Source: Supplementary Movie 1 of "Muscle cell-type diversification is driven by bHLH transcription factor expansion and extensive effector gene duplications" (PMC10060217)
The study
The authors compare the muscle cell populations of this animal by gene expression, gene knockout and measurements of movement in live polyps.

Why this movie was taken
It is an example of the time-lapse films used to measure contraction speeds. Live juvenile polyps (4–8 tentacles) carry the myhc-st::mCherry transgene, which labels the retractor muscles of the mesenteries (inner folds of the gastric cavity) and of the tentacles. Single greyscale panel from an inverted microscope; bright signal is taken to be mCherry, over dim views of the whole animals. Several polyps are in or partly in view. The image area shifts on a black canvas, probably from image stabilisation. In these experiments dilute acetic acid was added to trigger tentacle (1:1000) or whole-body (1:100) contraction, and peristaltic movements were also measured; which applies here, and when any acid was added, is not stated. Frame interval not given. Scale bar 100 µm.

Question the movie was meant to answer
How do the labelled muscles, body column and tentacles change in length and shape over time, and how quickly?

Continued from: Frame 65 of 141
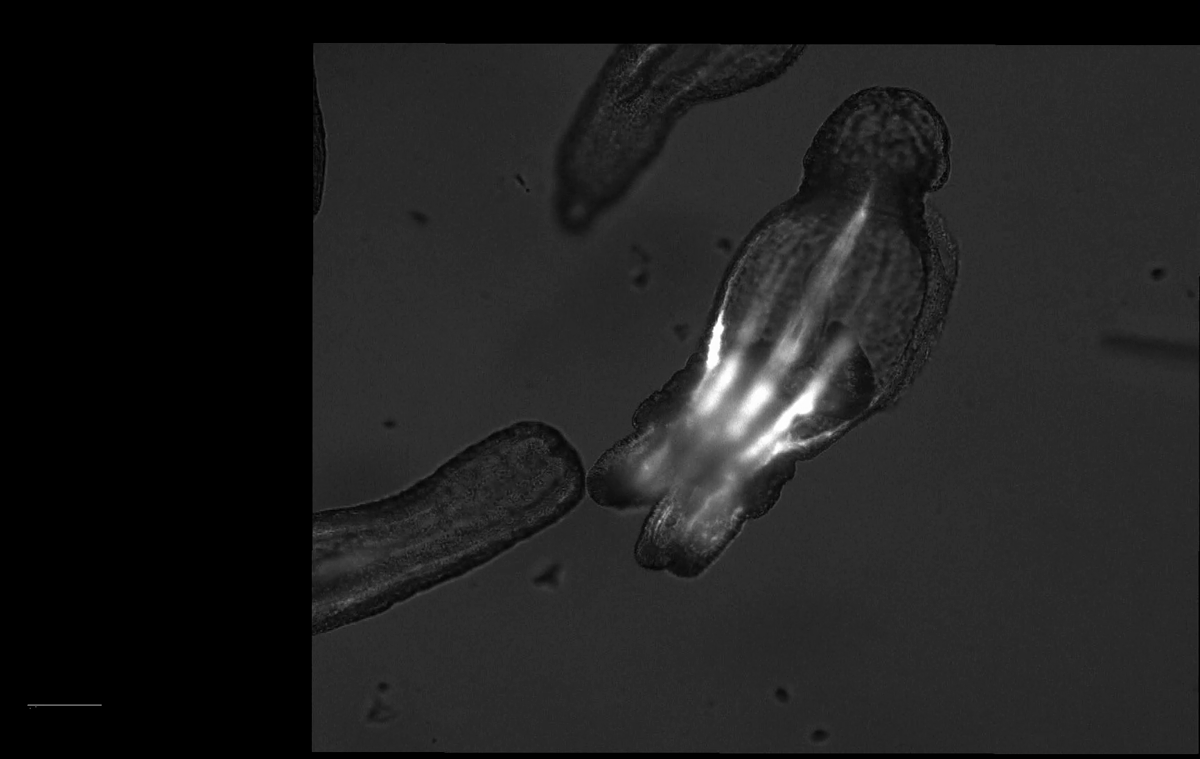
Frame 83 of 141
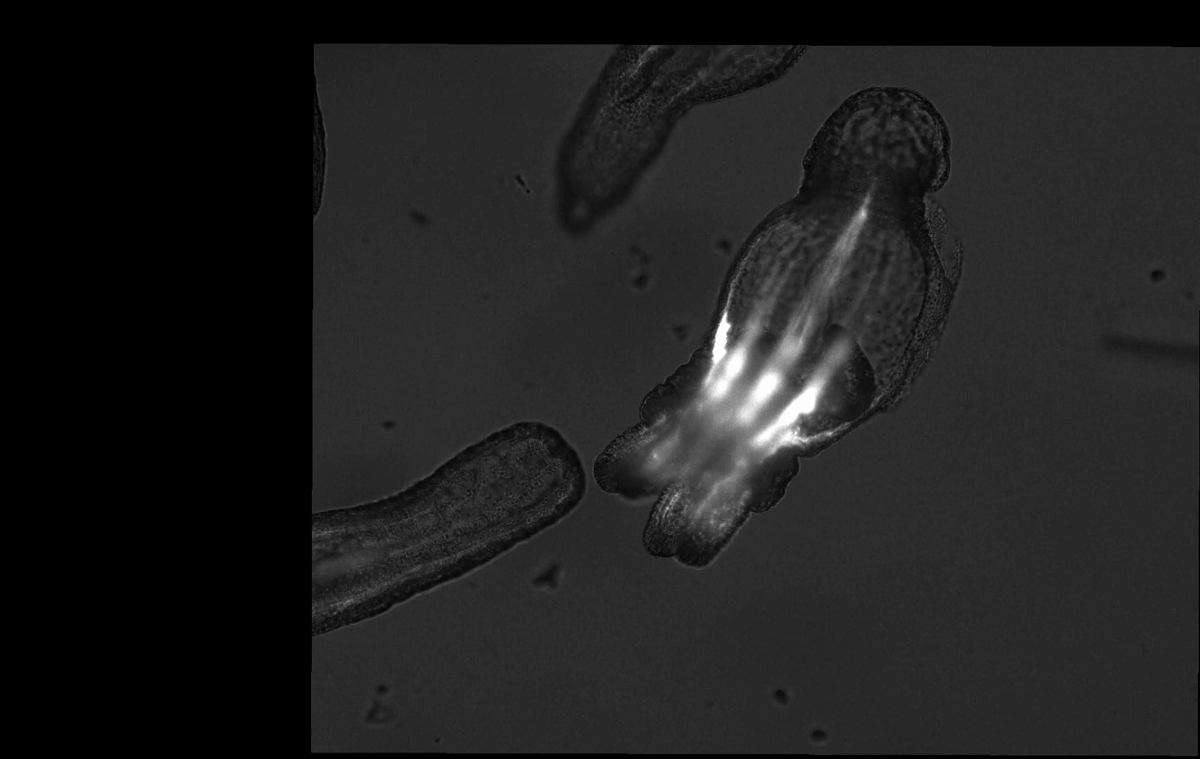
The main polyp keeps contracting, but more slowly. The tentacle tips move about 20 µm footward over four new exposures, against roughly 30 µm over the previous two. The decline is gradual: most of the movement comes in the first two exposures, at frames 70 and 74, and little in those at 78 and 82. The retractors are probably nearing the limit set by shorter fibres, buckled body wall and fluid pressure, though weaker nerve drive would look similar.

The oral ends of the mCherry-labelled retractors shift almost as far as the tips, while the aboral end of the long central band stays put. The muscle between these points is therefore shortening, and the tentacles are mostly carried along. Some mid-column muscle may now contribute. The scallops around the mouth bulge further. A clear gap now separates the tentacle from the neighbour, so contact is not sustaining the withdrawal. The fixed waist and still neighbours again show no peristalsis or shared response.

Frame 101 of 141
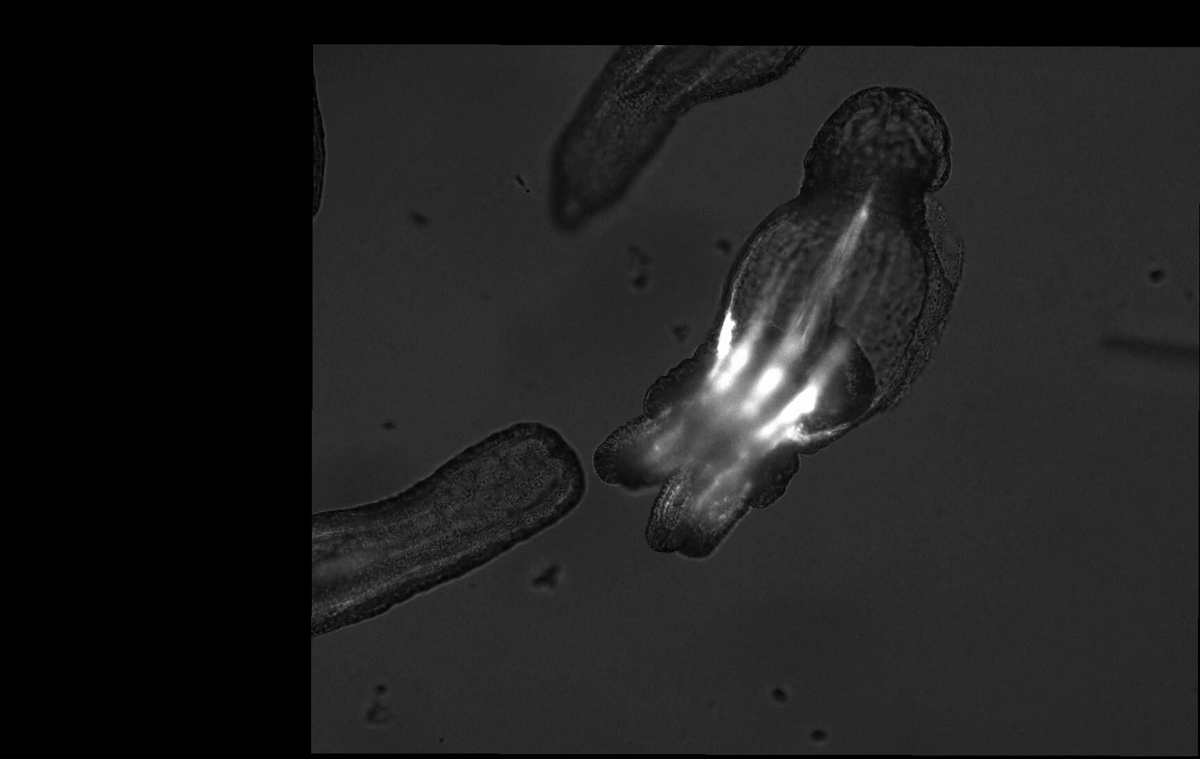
The main polyp is close to the end of its shortening: the retractors add only a little more contraction, in ever smaller amounts. The tentacle tips are drawn footward by about 7 µm, or roughly 1% of the polyp's present length, spread over the exposures at frames 87, 91, 95 and 100. The oral ends of the mCherry-labelled retractors shift by about 10 µm, while the aboral end of the long central band stays put, so the mesentery muscle accounts for the remaining pull. No re-extension follows, which means tension is probably being maintained; slow refilling would be another reason for the near-plateau. The steady slowing also fits a mechanical limit set by the folded wall and enclosed fluid, but cannot exclude fading nerve drive.

The waist still does not travel. One neighbour's tapered end shifts slightly late in the interval, without clear column shortening, whereas the closest neighbour keeps its shape. That small movement looks independent and is not evidence of a shared acid response.

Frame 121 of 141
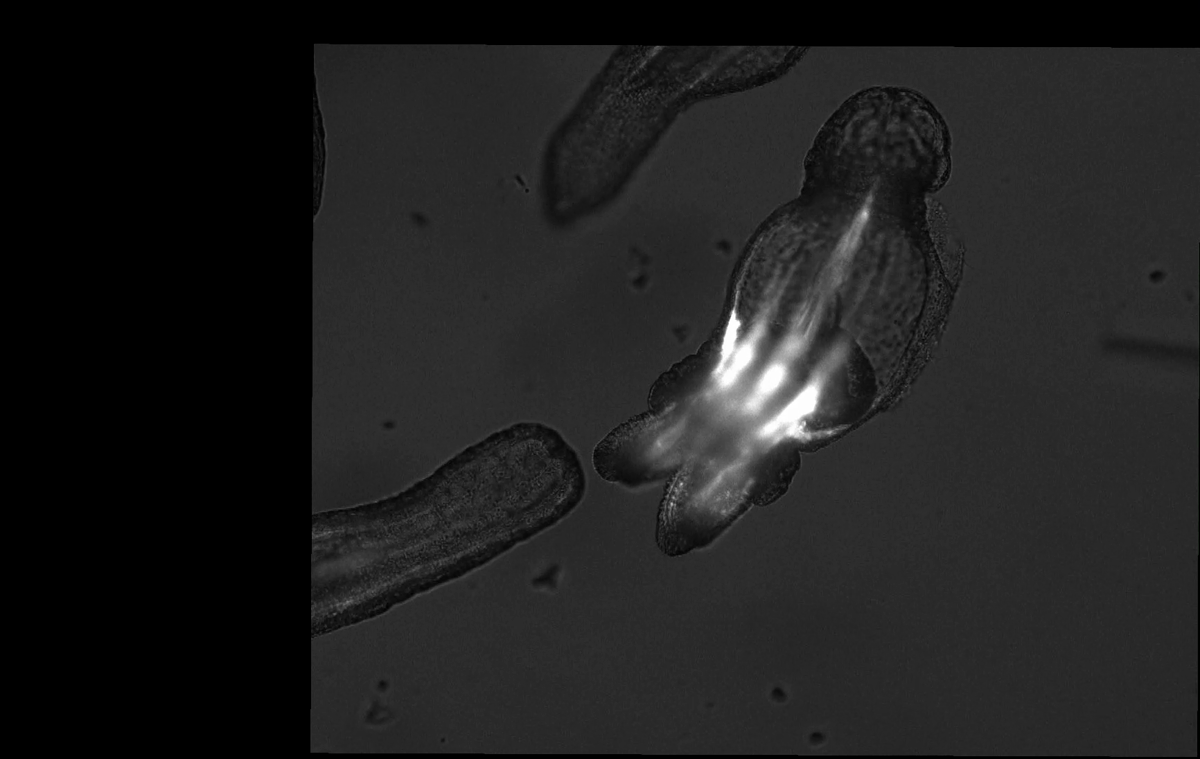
The retractors are now essentially holding their contraction, while the tentacles make the remaining adjustments. The brightest mCherry-labelled parts of the mesentery muscles creep footward by barely a detectable amount, and the aboral end of the long central band stays put. The mouth end does not re-extend, which further supports maintained tension, although slow passive refilling remains possible.

The two overlapping tentacles gradually rearrange: their double tip merges and, by frames 118–121, becomes one tapered outline as the mass narrows. One tentacle has probably slipped behind the other, perhaps shortening through its own retractor, since the main retractors hardly move; a change in tilt could look similar. The mouth-side folds shift only slightly and persist, so the wall has not been stretched out again.

The waist remains fixed. The neighbour with the tapered end keeps swinging slowly sideways without clear shortening, while the closest neighbour stays still, so neither peristalsis nor a shared acid response is evident.

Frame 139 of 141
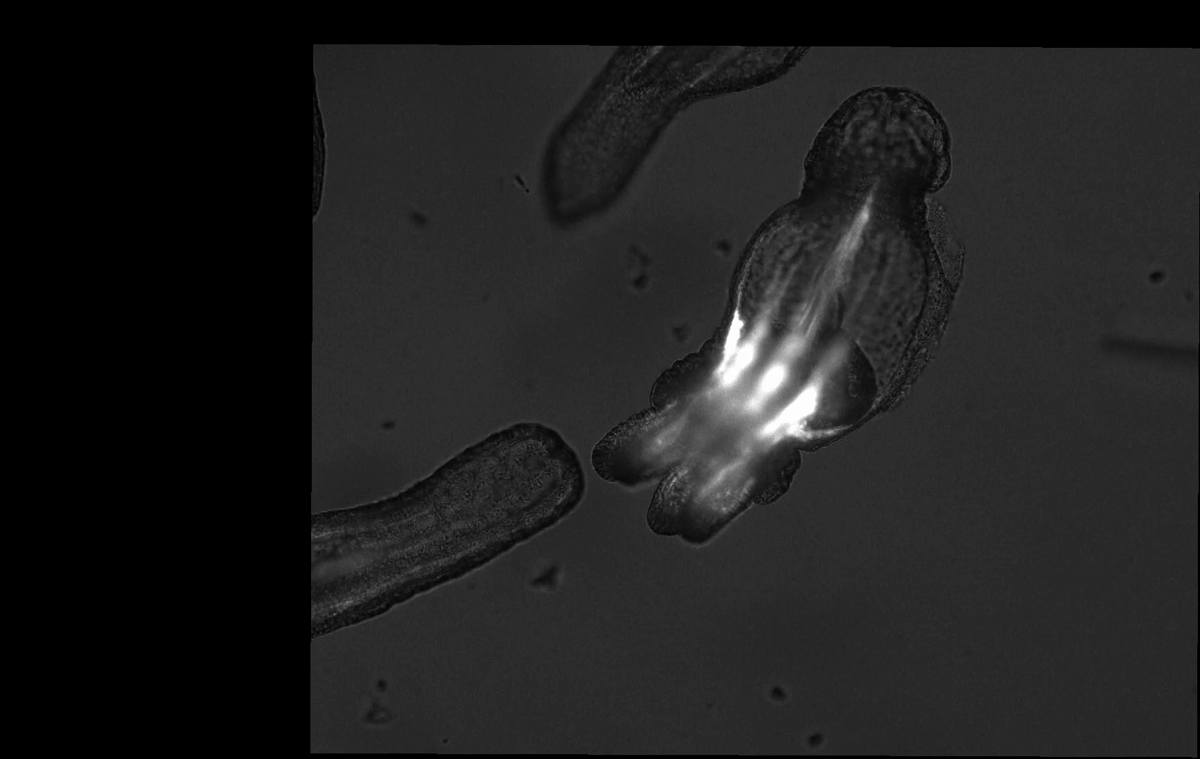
The paired tentacles make one more local adjustment while the mesentery retractors hold their contraction. Until about frame 133 the two overlapping tentacles share a single tapered outline. By frame 136 that tip blunts and draws toward the mouth, and by frame 139 two separate tips show with a notch between them. The tentacle that had formed the point has probably shortened through its own retractor and swung slightly aside, exposing its neighbour's tip. Tilt could contribute, but the reappearing tip supports the earlier reading that one tentacle was hidden by the other.

The brightest mCherry-labelled parts of the mesentery muscles barely move, the aboral end of the long central band stays put and the mouth-side folds persist. The tentacle muscles can therefore act without another column pull, probably through local nerve drive. The tentacle facing the neighbour keeps its shape, so this is not a renewed withdrawal of the whole crown. No re-extension, travelling waist or neighbour contraction appears, leaving the trigger unresolved.

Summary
The polyp works as a fluid-filled tube: longitudinal retractors shorten it, while enclosed fluid and ring-muscle tone shape the rest. Until frame 30 the column and its mCherry-labelled retractors held steady, and only one tentacle bent. At frame 31 the long tentacles and the mouth end began to withdraw together, and by frame 35 the visible tentacles were short, thick stubs. The mesentery retractors went on pulling the mouth end footward without visible re-extension, each new exposure generally adding less than the last. The file shows only about 33 distinct exposures, each repeated for four or five frames, so the apparent halts are not pauses by the animal. Shortening was concentrated in the oral part of these muscles, and the oral wall buckled into scallops. About 40% of the retractor shortening was done by frame 40, 60–65% by frame 48 and 85% by frame 65; little was added after frame 95. The overlapping tentacles still rearranged at frames 117–139. The waist near the foot never travelled. One coordinated activation followed by held tension probably explains the course, but neither was measured.

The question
The movie answers partly. Tentacles and column start within the same sampling step (frames 30–31), so their order is not resolved; the tentacles do most of their shortening by frame 35, whereas the column continues to about frame 95. The labelled span of the retractors fell from about 600 to 340 µm, and the distance from the foot to their oral ends by about a third, while mid-column width hardly changed. Tilt and a hidden mouth limit precision. The mouth end moved roughly 30–50 µm per exposure at the start; the tentacle tips moved about 15 µm per exposure at frames 59–65 and about 6 µm at 65–83. Without the interval between exposures, these cannot become true speeds. The trigger is unknown: the closest neighbour's stillness argues weakly against acid, and the shift of the field and focus at onset leaves handling of the dish possible. No peristalsis appeared. Brightness is not a measure of force.

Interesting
1. The retractors shorten in a smoothly slowing course and mainly orally, while the aboral end of the central band stays put. Only a smaller increment at frame 40, followed by a larger one at 44, departs from this, and uneven sampling could cause it. Drive, muscle mass or wall stiffness could differ along the column. I am fairly sure of the pattern and unsure of the cause. Calcium imaging of the retractors with fibre markers and faster sampling would test it.

2. The waist stays narrow while the column shortens, and neither the foot nor the mid-column swells obviously. Sustained ring-muscle tone could isolate the foot from displaced fluid, though a fixed anatomical constriction is possible, and fluid may leave through the mouth. Confidence is moderate for the shape and low for function. Tracking fluid-borne beads and relaxing the muscles would help.

3. A dark lobe inside the column appears beside one retractor by frame 35, as the column shortens, and becomes more prominent. The flank shows a double outline, plain from frame 48 when focus sharpens. Retracting pharynx or folded mesentery may push inward, while the outer outline may be folded wall, separated layers or a mucus sheath. Focus could contribute, so confidence is low. Three-dimensional imaging with membrane and epithelial-layer markers would distinguish these.

